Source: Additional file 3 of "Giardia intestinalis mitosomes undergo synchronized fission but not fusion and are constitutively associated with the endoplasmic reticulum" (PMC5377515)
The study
The authors follow mitosomes, very small and reduced forms of mitochondria, in the single-celled intestinal parasite Giardia intestinalis (strain WB), using live imaging and fixed, labelled cells, to learn how these organelles behave over the cell cycle.

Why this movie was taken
It is part of live imaging of trophozoites (the active, motile stage) from a culture enriched for mitotic cells by albendazole (100 ng/mL, 6 h, 37 °C), then washed. The cells express the mitosomal protein IscU fused to a Halo tag, stained with the TMR Halo ligand. This file is only the transmitted-light (DIC) channel, one grey panel showing cell outline and relief; the mitosome fluorescence and the merge are in separate files, so mitosomes are not marked here. The live-imaging setup described is a spinning-disc microscope with a 60× objective. Frame interval, total duration and scale are not given.

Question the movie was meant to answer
What do the shape, position and movement of the cell do over the recording, as a reference for the mitosome signal in the companion file?

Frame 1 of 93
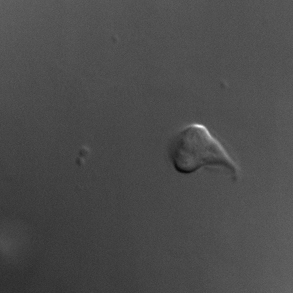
This is a Giardia trophozoite, a cell built around microtubules: a ventral adhesive disc underlies its broad front half, two nuclei sit within the area of the disc, and eight flagella, in four pairs, run as long axonemes through the cytoplasm before leaving the cell. In other studies, beating flagella drive swimming and help the cell position itself, the disc holds it to a surface, and the caudal axonemes run along the midline into the tail, which can flex. Mitosomes, tiny relics of mitochondria that make iron-sulphur clusters, lie partly as a central group between the nuclei and partly scattered. IscU-Halo marks them in the companion file, so this channel supplies the cell's outline and orientation, against which mitosome movement can be separated from movement of the whole cell.

The trophozoite now shows a single broad, rounded body tapering into one narrow tail that hooks at its tip, so a front-to-back axis can be proposed. The bent tail probably reflects caudal flexion, or a tilted, twisted cell. No cleavage furrow or second tail is visible from this angle. That does not exclude division: the companion files are titled as a dividing Giardia, and a furrow lying edge-on, or a partner lobe hidden by overlap, would be missed. DIC does not resolve the nuclei here, so albendazole enrichment alone cannot establish its mitotic stage. Whether it is attached or swimming cannot be told from one frame.

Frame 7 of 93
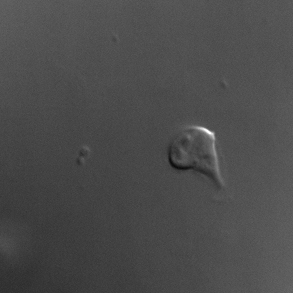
The trophozoite is turning almost on the spot: the tail, the lateral shoulder and the opposite rounded lobe all swing the same way by roughly 20–30°, while the body's centre barely moves and nearby particles stay put. The turn is therefore mainly whole-cell rotation, not tail bending alone or stage drift. The hook at the tail tip straightens first, then the rotation builds. Faint strands beyond the tip change position from frame to frame and are probably caudal flagella, so the earlier hook may have been partly flagellar.

Flagellar beating probably supplies the torque. Turning with so little displacement would fit a loose hold by the disc, but a free cell with unbalanced beating could do the same. The shoulder also sharpens into a corner, suggesting that the cell tilts or its edge deforms as it turns. No furrow appears. Mitosomes carried passively by this turn would trace arcs in the companion file, so their positions need reading relative to the cell axis.

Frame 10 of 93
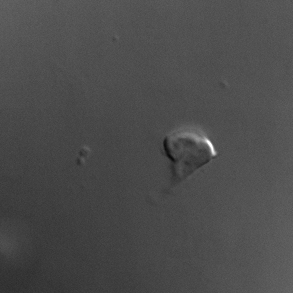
The trophozoite keeps turning in the same direction, and it now also tilts. Its outline swings by roughly 60° around a body centre that shifts only slightly, with more than half of the turn in the last step. The shoulder and straight flank turn by about 50–60° and the tail by about 60–75°, so the tail largely keeps pace with the body; tail flexion or tilt is needed only for the small excess.

The tilt shows in the body looking shorter, the tail fading out of focus and a blurred band appearing outside a curved anterior ridge. That ridge may be the rim of the disc or its surrounding flange, but DIC alone cannot identify it. A flat, sealed disc should resist such tipping, so the cell is probably free or held only at part of its edge, with flagellar beating, possibly aided by caudal flexion, turning it.

The notch between lobe and tail deepens as the cell tilts. Projection could exaggerate it, but a real indentation seen from a better angle would look the same, so this view cannot decide between a fold and a furrow. In the companion file, mitosomes could leave focus or appear closer together without moving inside the cell.

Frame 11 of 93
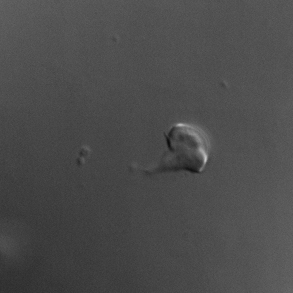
The trophozoite keeps up the fast turn of the previous interval. In this single step the shoulder, the notch beside the lobe and the straight flank swing roughly 30–45° in the same direction as before, much like the step just before it. The body's centre shifts only slightly and nearby particles stay put. The tail goes round with the body, so this step is mostly whole-cell rotation, although the flank's slight new curve could mean mild tail flexion.

The tail can now be followed further, to a blurred, thread-like end that probably includes caudal flagella, so the cell's tilt has changed as it spins. Fine curved lines outside the anterior margin may be the disc rim or its flange seen obliquely, or optical fringes. A thin spike beside the lobe could be a flagellum leaving the cell or an edge of the flange.

Unbalanced flagellar beating of a loosely held or free cell remains the likeliest drive. The notch stays in the same place between lobe and tail despite the changed tilt, which makes a real indentation more likely, though it does not cut across the body.

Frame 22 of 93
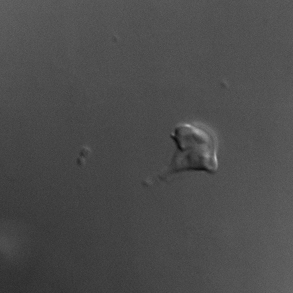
The trophozoite has stopped spinning and now rocks around one orientation, so whatever torque drove the turn is balanced or resisted. The body narrows and tips up by frame 15, then relaxes and broadens. Meanwhile the tail end swings back and forth several times rather than in one direction. That swing exceeds the body's, which favours tail flexion or flagellar bending, although changing tilt could exaggerate it.

The tail's thin end now breaks into separate in-focus spots, as expected if undulating caudal flagella cross the focal plane. From about frame 15 the body also creeps away from its tail, by roughly a fifth of its width, while nearby particles stay put. This is probably weak flagellar propulsion against a loose hold, but a free cell remains possible.

By frame 22 the posterior flank and its corner are sharper and squarer, probably from changed tilt or flange deformation. The spike stays with the lobe throughout, so it belongs to the cell. The notch neither advances nor disappears as the cell rocks and tilts. It is therefore probably a real indentation between lobe and tail; whether it is a fold or a stationary cleavage furrow cannot be told here.

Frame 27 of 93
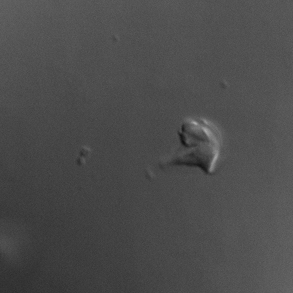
The trophozoite keeps rocking rather than resuming its spin, so the opposing torques stay near balance. The shoulder corner swings inward at frame 23, returns outward by frames 25–26, then comes in again at frame 27, while the opposite lobe barely shifts sideways until the last step. That unequal motion points to changing tilt or bending of the shoulder, perhaps its flexible flange, as well as whole-cell turning. The corner's alternation between a blunt, doubled edge and a thin, sharp one fits a margin rolling through focus, though a flagellum lying along it could contribute.

The tail end also swings one way, back, then out again, its spots fading and returning. This supports repeated caudal flagellar beating or tail flexion, but the unknown frame interval prevents estimating a beat rate.

Only the final step moves the lobe clearly, with a turn of roughly 10° overall. The notch looks deeper as the cell narrows, but no furrow crosses the body.

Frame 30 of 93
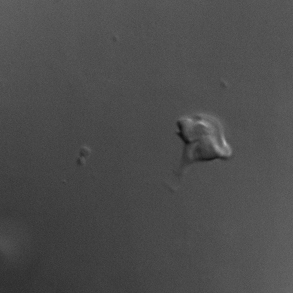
The trophozoite turns and rolls together, bringing a different part of its margin into view. The posterior flank and tail swing the same way by roughly 20°, while the lobe and its spike barely move, so this is not a flat, rigid rotation. The shoulder moves outward first; the tail follows, with its biggest swing in the last step. Uneven flagellar beating, probably with some tail flexion, could produce this, and the lag fits either bending or changing tilt.

The shoulder goes from a thin point to a doubled edge, then opens into a rounded loop continuous with the pale band along the anterior margin. This strengthens the reading of a thin, flexible border, probably the lateral flange, rolling toward a face-on view, and makes a flagellum lying there less likely as the main cause.

A line now runs inward from the notch. It may be an overlapping disc or flange edge; with one tail and no matching opposite indentation, it is not convincing evidence of a cleavage furrow.

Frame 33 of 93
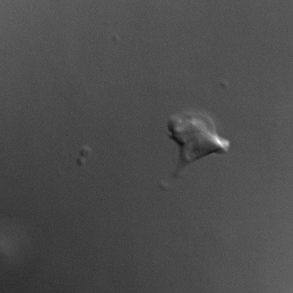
The trophozoite keeps rolling and flexing, and its body now also slips sideways toward the lobe. The lobe, notch and tail base shift together by roughly a tenth to a sixth of the body's width, in two similar steps after frame 31, while nearby particles stay put. The tail end follows, swinging furthest in the last step. Beating flagella probably push a cell that is free or only loosely held, since a firmly sealed disc should resist this slip.

The shoulder moves independently: it swings forward, drops back, then swings forward again. Its open loop closes into a blunt tip, then a sharp ridge, and finally flares beyond a narrow crease. A thin lateral flange turning edge-on and twisting would explain this sequence, although a flagellum at the margin could contribute to the last shape.

The line running inward from the notch fades as the cell rolls. An overlapping edge would do this, but so would a real cleft turned out of focus, so the fading does not decide between them. In the companion file, this slip would carry all mitosomes along together.

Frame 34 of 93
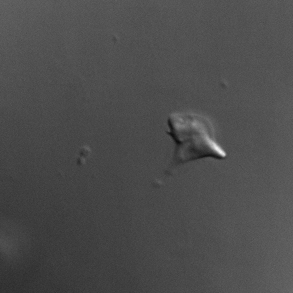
The trophozoite folds its flared shoulder back into a narrow, tapering point in this single interval, as expected if the thin lateral flange rolls edge-on again. The crease seen before is gone. The shoulder tip swings back toward the tail by roughly 15–20°, while the tail base and tail end swing the same way around the body, the tail end by less than 10°. The lobe stays almost in place, so a modest whole-cell turn is combined with changing tilt and local bending of the shoulder. Uneven flagellar beating probably supplies the force.

The posterior flank changes from nearly straight to concave beside the shoulder, which supports bending or twisting there. The lobe's margin and its spike sharpen together, probably because the roll brings that side into focus.

The quick loss of the flare favours a pliable margin over a lasting change of cell shape. The notch persists but has not advanced, so any furrow it might represent is not progressing in this interval.

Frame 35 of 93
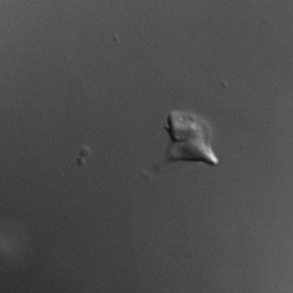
The trophozoite keeps turning in the direction of the last step, and now nearly the whole cell takes part. The shoulder tip, posterior flank and tail end swing by roughly 13–17°, and the lobe's outer margin, almost still before, follows by about 10°. The body's centre shifts only slightly and nearby particles stay put. This is mostly whole-cell rotation, probably driven by unbalanced flagellar beating, with less local bending than in the previous interval. The shoulder stays a tapered point.

Some tilt continues, as the shoulder looks slightly shorter and the spots along the tail fade, probably because caudal flagella leave focus. The line running inward from the notch also returns, sharper but ending within the body. Its fading and return with the cell's pose rule out a steadily advancing furrow, but fit either an overlapping edge of the disc or flange, or a fixed cleft between two lobes that shows only from some angles. In the companion file, mitosomes should share this rotation before any movement inside the cell is inferred.

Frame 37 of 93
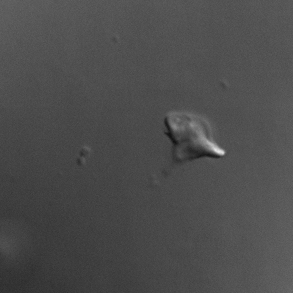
The trophozoite reverses its turn, so the torque on it has changed sign and it is rocking again. The shoulder tip swings about 20° away from the tail, while the lobe's outer margin and the tail end follow the same rotation by roughly 10°. The body's centre hardly moves. The larger swing of the shoulder means that local bending is added to a modest whole-cell turn, probably powered by uneven flagellar beating.

The shoulder passes through a brief twist at frame 36: a sharp crease appears with a thin flare beyond it, then closes into a longer tapered tip. The rest of the body changes little in that step, so local twisting of a pliable margin explains it better than whole-cell roll. A similar flare at frame 33 also accompanied a forward swing, suggesting a repeated motion, perhaps with a nearby flagellum pulling on the edge.

The notch becomes shallower and its inward line softens as the cell turns, so its apparent depth depends on pose and cannot be used to time a furrow.

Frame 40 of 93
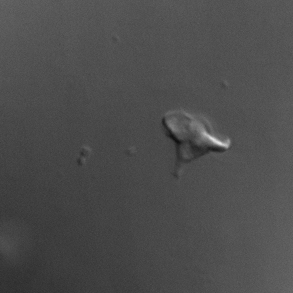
The trophozoite continues the reversed turn, so the torque bias established in the last interval persists. The lobe's outer margin rotates by roughly 10° and the shoulder tip slightly more, while the tail swings the same way by about 20–30° and the body's centre stays nearly fixed. The tail's extra swing, mostly in the first and last steps, suggests flexion or caudal flagellar bending, although tilt also contributes as its thin end comes into focus.

The lobe meanwhile opens toward face-on and becomes a rimmed oval by frame 40. This could be a disc on that lobe coming into view, though DIC cannot identify it.

The shoulder runs through another twist: it flares beyond a crease, closes to a blunt, forward-pointing tip, then becomes a sharp ridge with an upturned end. The recurrence supports repeated bending of a pliable flange, probably driven by a nearby flagellum, but sampling prevents a beat rate.

Isolated spots appear well away from the tail in the last two frames, in different places; they could be flagella crossing focus or drifting particles, so detached spots alone are weak evidence for caudal beating. The notch sharpens without any furrow crossing the body.

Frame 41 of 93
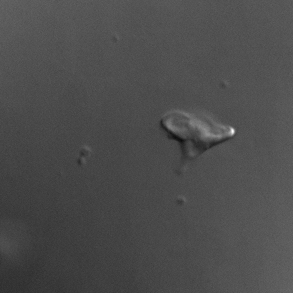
The trophozoite turns a little further in the same direction, but the strongest change is local: the shoulder unfolds from its twist. Its tip swings forward by nearly 20°, while the lobe's long lower edge rotates by roughly 10° and the tail end by only a few degrees around an almost fixed body centre. The narrow ridge with an upturned end becomes a broader, blunt point, and the posterior flank straightens. A pliable flange rolling toward face-on explains this, with uneven flagellar beating probably supplying the force.

A flat surface now lies between the body's inner ridge and the anterior margin, where a detached curved line stood before. This favours that line having been the flange's edge rather than an optical fringe.

The tail shortens slightly and blurs, so tilt contributes. The isolated spot beside the cell is gone, and another lies beyond the tail; caudal flagella or a drifting particle both remain possible. No furrow crosses the body.

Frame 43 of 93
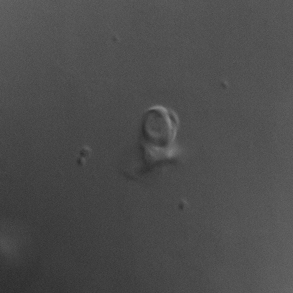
The trophozoite abruptly rolls out of its former plane and slips sideways, ending the slow rocking. Up to frame 42 it only turns and tilts slightly; in the next interval its body shifts by roughly half its former width toward the lobe side, the shoulder point disappears and the width shrinks by about half. Nearby particles do not share the jump, so flagellar beating probably tipped a free cell, or one whose weak hold had just failed. A disc sealed to the surface could hardly permit this.

The lobe's oval face, already opening by frame 42, now stands upright with a sharp rim and a second curved edge beside it. These could be the disc rim and overlapping flange seen obliquely; two developing daughter discs are possible, but DIC cannot identify them. The blurred posterior and shifted tail fit strong tilt, perhaps with tail flexion.

The spot beyond the tail stays behind, drifting slightly, so it is probably a free particle rather than a caudal flagellum. In the companion file the mitosomes of this frame still lie mostly where the cell was one frame earlier, so the two channels were not recorded at the same instant and cannot be overlaid during this jump.

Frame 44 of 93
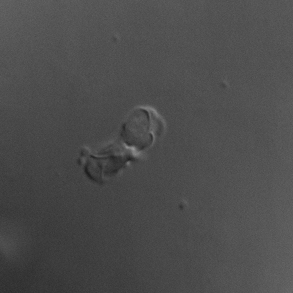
The trophozoite rolls again and now looks like two broad lobes joined at a narrow waist, so it is probably a late-dividing pair of daughters. The upper lobe slides by roughly half its width and opens toward face-on. Its rounded, rimmed face has an inward step on one side, as expected of a ventral disc whose spiral ends overlap. The other lobe comes into focus where only a blurred posterior lay before, with its own curved margin and internal ridges; a second disc there is likely but not resolved.

The roll probably exposed an existing constriction, because a notch has stayed beside the lobe since the early turn. With the frame interval unknown, rapid deepening cannot be excluded: in other work Giardia can complete cytokinesis in about 50 seconds (PMC9089883). A strongly twisted single cell, or a second cell arriving, remains possible. If these are daughters, flagella pulling them in different directions could explain the earlier rocking and twisting. The companion signal is drawn into streaks across the pair here, as expected if the cell moved while the mitosomes were being recorded, so their positions in this frame are unreliable.

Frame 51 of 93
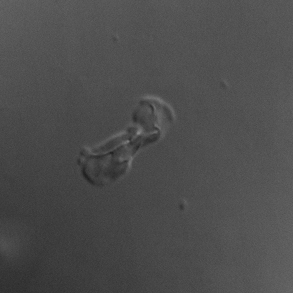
The two lobes move apart while staying joined, which fits late-dividing daughters pulling on a shared bridge, though unfolding of one twisted cell remains possible. The lower lobe's far end holds its place, as if anchored, while the upper lobe advances by about a third of its width and lengthens the pair by roughly 15%. Most of this happens by frame 49, then it nearly stalls. The pair has also stopped turning and spreads in one focal plane, so it has probably settled on the glass. In other studies, Giardia daughters swim apart and so put tension on the membrane between them (PMC9089883), so flagellar thrust is a likely source here.

The upper lobe's oval face shrinks while the gap to the outer margin widens, so that margin is probably the flange. Tilt could cause this, but so could the flange spreading on the glass, as it unfolds when other trophozoites attach (PMC9089883). From frame 46 the compact waist opens into a bridge with lengthwise ridges running between the lobes, which makes a second cell merely arriving less likely. The ridges could be axonemes or membrane folds. The bridge does not clearly thin, so separation is not progressing toward abscission here; changing tilt could account for some of the lengthening.

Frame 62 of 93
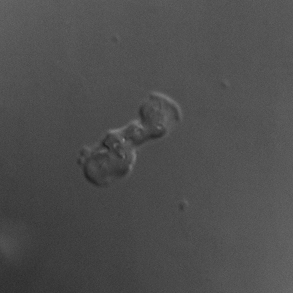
The pair, probably two daughters, is reorganising its bridge more than pulling apart. The fold along the lower lobe steadily withdraws toward the waist: it reaches almost to the far end at frame 51, is clearly shorter by frame 57, and by frame 62 ends in a blunt shoulder with an indentation behind it. The lobe's outer margin holds still, so a large roll is unlikely to explain this. Cytoplasm and slack membrane are probably being drawn into the bridge and lower lobe, although local twisting could contribute. This weakens my axoneme reading for the main ridge, since an axoneme should not shorten like this.

The bridge becomes lumpy, with small refractile structures that DIC cannot identify, and the lower lobe's bridge-facing side bulges outward. The upper lobe gains only about 15% of its width, a good part of it in one jerk between the last two frames, as a brief flagellar pull or a give in its hold would produce. The bridge does not consistently thin, so abscission is still not evident.

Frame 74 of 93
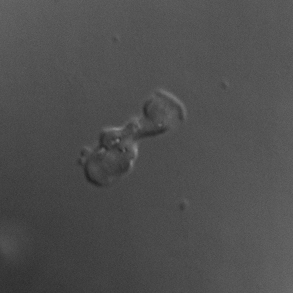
The probable daughters are now thinning their bridge as well as stretching it. The upper lobe moves outward by roughly a tenth of its width, nearly all of it by about frame 70, while the lower lobe's far margin stays put, so the far end still behaves as an anchor and flagellar thrust remains a likely pull. Next to the upper lobe, the thick, lumpy bridge narrows gradually and its lower edge straightens into a taut band. That band could be stretched cortex or an axoneme bundle; DIC cannot distinguish them.

Material withdraws toward the lower lobe: its side facing the bridge swells into a squarer bulge, the remaining fold shortens, and refractile granules that were apart draw together there. Cytoplasm and slack membrane are probably being retrieved as tension rises, although slight twisting could contribute. This is the first sustained narrowing, and it strengthens the case for late cytokinesis, but the lobes remain joined. Granule identity is unknown; they cannot be taken as mitosomes.

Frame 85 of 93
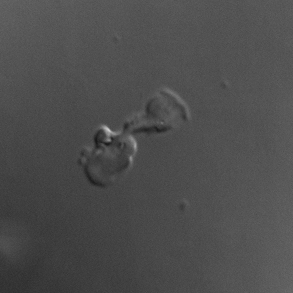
The probable daughters now concentrate the thinning of their bridge into a neck beside the lower lobe, which narrows by roughly a third to two-fifths, most clearly between frames 79 and 82. The upper lobe advances by about a tenth of its width at most and the lower lobe's far margin holds still, so stretching alone is a weak explanation. Local membrane remodelling and cytoplasm draining from the neck are probably contributing. In other studies, Giardia divides without myosin, with daughters swimming apart to put tension on the furrow (PMC9089883) and membrane traffic contributing.

On either side of the neck the lower lobe rounds up: the squarer bulge becomes a compact, high-relief knob enclosing the granules, and the opposite shoulder swells smoothly. Displaced cytoplasm rounding under surface tension would explain this, though local tilt could add relief. The bridge's lower band becomes uneven from frame 81, so my reading of it as taut looks less secure. The daughters remain joined, so abscission has not been seen.

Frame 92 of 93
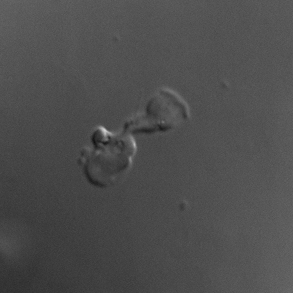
The probable daughters have stopped gaining distance, but the lower one keeps remodelling beside the neck. The upper daughter's disc-like face and flange margin, and the lower daughter's far edge, hold almost still, so flagellar pull is now weak or balanced by the bridge's resistance. The granule-containing knob shifts gradually away from the neck by roughly a fifth of its width, and the membrane between them stretches into a longer, shallower saddle. With both ends stationary, this favours local redistribution of cytoplasm and membrane over whole-cell stretching, although slight local tilt could contribute.

Inside the swollen shoulder, small granules give way to a clearer ring-like structure, which may be a vesicle or vacuole forming or simply coming into focus; DIC cannot identify it.

The neck stays narrow with little further thinning, so the constriction persists without progressing to abscission. In other work a thin cytoplasmic bridge can join Giardia daughters for seconds to tens of minutes (PMC9089883), so this pause need not mean that division failed. The daughters are still joined in the last image of them, as the final frame is blank, and mitosome exchange across the bridge cannot be judged from this channel.

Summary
Giardia moves with eight flagella and grips surfaces with a ventral microtubule disc. In other studies it divides without myosin: daughters detach and swim apart, putting tension on the furrow (PMC9089883). Until frame 42 this cell turned, rocked and tilted almost on the spot. It spun fastest at frames 9–11, by about 30–45° per frame, and reversed at 35–37. Its shoulder repeatedly flared and folded, so it was probably free or weakly held, and driven by unbalanced flagellar beating. A notch stayed beside its lobe from about frame 10, through many changes of pose.

At frames 43–44 it rolled, moved aside and appeared as two joined lobes, probably late-dividing daughters; the upper shows a disc-like face. The constriction probably predated the roll. The pair then stopped turning and spread in one focal plane, as if settled on the glass. The upper lobe advanced while the lower lobe's far margin stayed put, lengthening the pair by roughly a quarter, more than half of it by frame 51. The bridge opened (46–51), reorganised (51–62) and narrowed (62–85), as the lower lobe rounded up beside its neck. At frame 92 they remained joined; frame 93 is blank.

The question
The movie answers this partly. Position and gross movement are clear: near-stationary turning and rocking (frames 1–42), an abrupt sideways roll (42–44), then slowing elongation about a fixed lower lobe (44–85), with little further separation by 92. Shape is clear from frame 44, when two lobes and a bridge are visible. Before that, tilt and overlap hid the true form, so frames 1–42 are a poor map for mitosome positions.

The companion files add a caution. At frame 43 the mitosomes still lie mostly where the cell was at frame 42, and at frame 44 they are streaked, so the channels are not simultaneous and cannot be overlaid during fast movement. From about frame 46 they match. Mitosomes are then seen on both sides of the bridge, with more and brighter ones on the lower side, though focus could bias this. The lobes need separate axes because they move relative to each other. DIC shows neither mitosomes nor nuclei, and no time or length scale is given, so speeds, mitotic stage and the final mitosome shares cannot be judged.

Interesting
1. The cell stops spinning and rocking once the two lobes come into focus (frames 44–51), and the upper lobe's flange-like margin spreads. A usable daughter disc or the flange may have attached and given the flagella something to pull against. Yet in other work trophozoites detach and resorb the flange to divide, and a stabilised flange blocks cytokinesis (PMC9089883), so attachment might instead hold the pair together. Moderate confidence in the change, low in the cause. Test: image tagged disc and flange proteins with interference reflection microscopy, and perturb each.

2. The neck narrows by roughly a third to two-fifths, mostly at frames 79–82, while the daughters barely separate. This could mean local membrane remodelling rather than simple stretching. Moderate confidence, since twisting could contribute. Test: follow a membrane marker in 3D while blocking membrane traffic or flagellar beating separately.

3. Remodelling is uneven: the lower lobe forms a granule-containing knob and a swollen shoulder with a ring-like structure (74–92), while the upper lobe changes little, and separation stalls. Displaced cytoplasm, a vacuole, or stress could explain it: fluorescence imaging can stall Giardia cytokinesis, probably through oxidative stress (PMC9089883), and many albendazole-treated cells attempt cytokinesis with undivided nuclei (PMC8422661). Low confidence. Test: compare untreated dividing cells, use endomembrane and DNA markers and vary light dose.

